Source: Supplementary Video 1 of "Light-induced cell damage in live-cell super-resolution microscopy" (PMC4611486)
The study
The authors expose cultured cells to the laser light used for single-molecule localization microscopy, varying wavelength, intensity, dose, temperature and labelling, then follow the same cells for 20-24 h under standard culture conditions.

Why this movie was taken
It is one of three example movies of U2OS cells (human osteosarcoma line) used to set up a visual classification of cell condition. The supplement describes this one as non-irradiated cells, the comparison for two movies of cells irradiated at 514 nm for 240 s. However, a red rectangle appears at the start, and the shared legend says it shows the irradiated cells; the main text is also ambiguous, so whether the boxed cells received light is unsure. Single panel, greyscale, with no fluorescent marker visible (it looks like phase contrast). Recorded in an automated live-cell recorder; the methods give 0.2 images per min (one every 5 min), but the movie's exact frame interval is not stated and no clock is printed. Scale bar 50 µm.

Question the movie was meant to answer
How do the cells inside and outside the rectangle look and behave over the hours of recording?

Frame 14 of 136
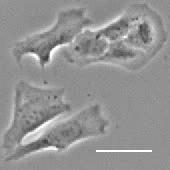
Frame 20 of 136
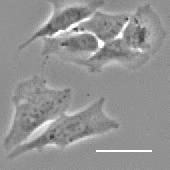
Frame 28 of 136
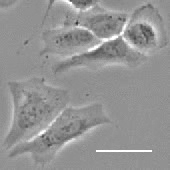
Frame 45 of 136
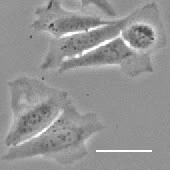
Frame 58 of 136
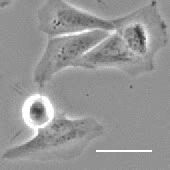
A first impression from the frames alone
Two different cells make contact at the spot where the migrating cell left its fibre end. Seen: a dark dot at the distal end of the migrant's trailing fibre stays on the substrate after the cell leaves. It shifts slightly up to about frame 28, then stays almost fixed to about frame 47 beside debris that does not move. The group's lower cell ends its thin tail at this dot around frames 35-39. After that tail lets go, the group's left cell sends its own process to nearly the same place by frame 47 and broadens it into the bridge that first joins the two groups. Established: retraction fibres and migrasomes left by migrating cells can carry adhesive and signalling material, and following cells can respond to them. Inference: the remnant acts as a landing site or trail, so one departing cell helps set where two groups later join. Simple geometry is the main rival, because this is also near the closest point of the left-hand cell's margin.

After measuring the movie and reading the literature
Later cells touch down on a cell's remnant
A cell crawling away left a thin beaded thread ending in a tiny dot, and hours later two other cells reached that dot, one passing over it and one ending on it, but the dot also lay near the shortest route between the two groups, so guidance by the remnant is untested.

Early in the movie of non-irradiated U2OS cells, one cell leaves a small cluster, drawing out a rear tail that crosses its left-hand neighbour. The tail thins to a fibre whose far end carries a dark dot on bare ground just beyond that neighbour's edge. At frames 16-17 the fibre breaks from the migrant, leaving a beaded thread about 20 um long between an upper bead and the dot. The thread stays detectable in 14 of 18 frames up to 34, and the dot is trackable to about frame 47. At about 10 min per frame, inferred from Fig. 1a, that is roughly 5 h. Size, beading and lifetime fit a retraction fibre with a migrasome-like end, but there is no marker.

Three cells then meet the dot. The neighbour's own edge moves up to it at frame 18 and keeps a corner there. The lower cell of the other group passes a thin tail over it at frames 35-37. Contrary to the first reader, this tail does not stay: by frames 40-42 it has slid 6-11 px along the margin, and it lets go at frame 43. Finally, at frame 46, the group's left cell sends a thin process that ends on the dot and broadens into the lasting bridge. So 1 of 2 processes from the other group was retained at the dot.

Does the remnant matter? Removal or repeated encounters would be needed, and neither can be had here. The tests that could be run are inconclusive. From the tip seen one frame earlier, the shortest route lands about 5 px left of the dot; from the base of the process it lands right behind it; the first tail's prediction is within 3-4 px. The process lies close to the old thread's lower path (mean 1.0 px at frame 46), but among simulated paths ending at the dot 9-15% lie as close. The thread was itself mostly undetectable in frames 39-45 (above background in 2 of 7), so the process may have met the dot alone or retraced its own cell's recent retraction. The neighbour's corner sits at the dot, so margin shape and remnant are confounded. In movie 3 contact forms with no visible remnant; movie 2 offers no tip landing to score.

The paper does not discuss this, although Fig. 1a happens to show fibre and dot. Footprints that favour later cells and migrasomes as signposts are already in print. The sighting is real with a correction; anchoring of one process is possible, about 0.4; a decisive role in where the groups join is unproven.

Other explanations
1. Geometry only (about 0.4). For: nearest-margin predictions come within 0-6 px for both processes, depending on start point; the lower-left cell's corner sits at the dot; contact forms without a remnant in movie 3; 17% of landings drawn uniformly over the geometric window fall within 1 px of the dot. Against: the process ends on the dot itself rather than merely near it.

2. The left cell re-extended along its own recent retraction path (about 0.15). For: its tongue covered the upper thread at f35-42 and withdrew at f43; the strip contrast rises at f45 (6.1, more than 2 SD) one frame before the strong strand, while the old thread was mostly undetectable at f39-44. Against: no thin strand of that cell to the dot is resolved before f45.

3. The lower-left cell reaches out from its corner (about 0.05). Against: at f46-47 the strand is thick at the upper cell and tapers to the dot.

4. Artefact or mistaken dot (under 0.03). Against: peak contrast usually 24-50 grey levels for more than 30 frames, and Fig. 1a independently shows the fibre (t1) and the dot with the approaching tail (t2).

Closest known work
Nearest: PMC8257581 (opened). MDCK cells leave long-lived footprints (fibronectin, laminin), and cells plated on substrate conditioned by an earlier batch spread and move more readily. Same: deposits from earlier cells favour later cells. Differs: printed tracks and whole-cell motion, not one fibre and one process.

PMC11473597 (opened): review; migrasomes left in place may act as 'footprints' informing neighbours, can be internalised or stick, and can chemoattract. Same: the idea. Differs: in the passages read, no process landing on a remnant and becoming a bridge.

PMC7617726 (opened): review; migrasomes are 0.5-3 um, substrate-anchored, integrin-rich and last hours; broken fibres bead. Matches appearance and lifetime. Differs: no use as a contact site in the passages read.

PMC5662575 (abstract only): protrusions follow local fibre orientation; not cell remnants.

Left as new: a single phase-contrast sequence of thread, dot and later process ending on the dot. The mechanism is not new and not shown.

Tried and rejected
Path overlap was first read as evidence of guidance; a simulated null (landing uniform over the geometric window, random bow of 2 px SD) gave 2% (f46) and 6% (f47) overall but 9% and 15% given an end at the dot, so it is kept only as weak support. That null's parameters are my choice. The dot tracker jumped at f36-37 and after f47; those values are not used. The automatic path for f31-34 jumped to the approaching tail and was discarded. Halo-ridge columns captured by other structures were dropped by hand, and tip coordinates were read by eye, so nearest-point values are good to about 2-3 px. Movies 2 and 3 gave no comparable encounter.

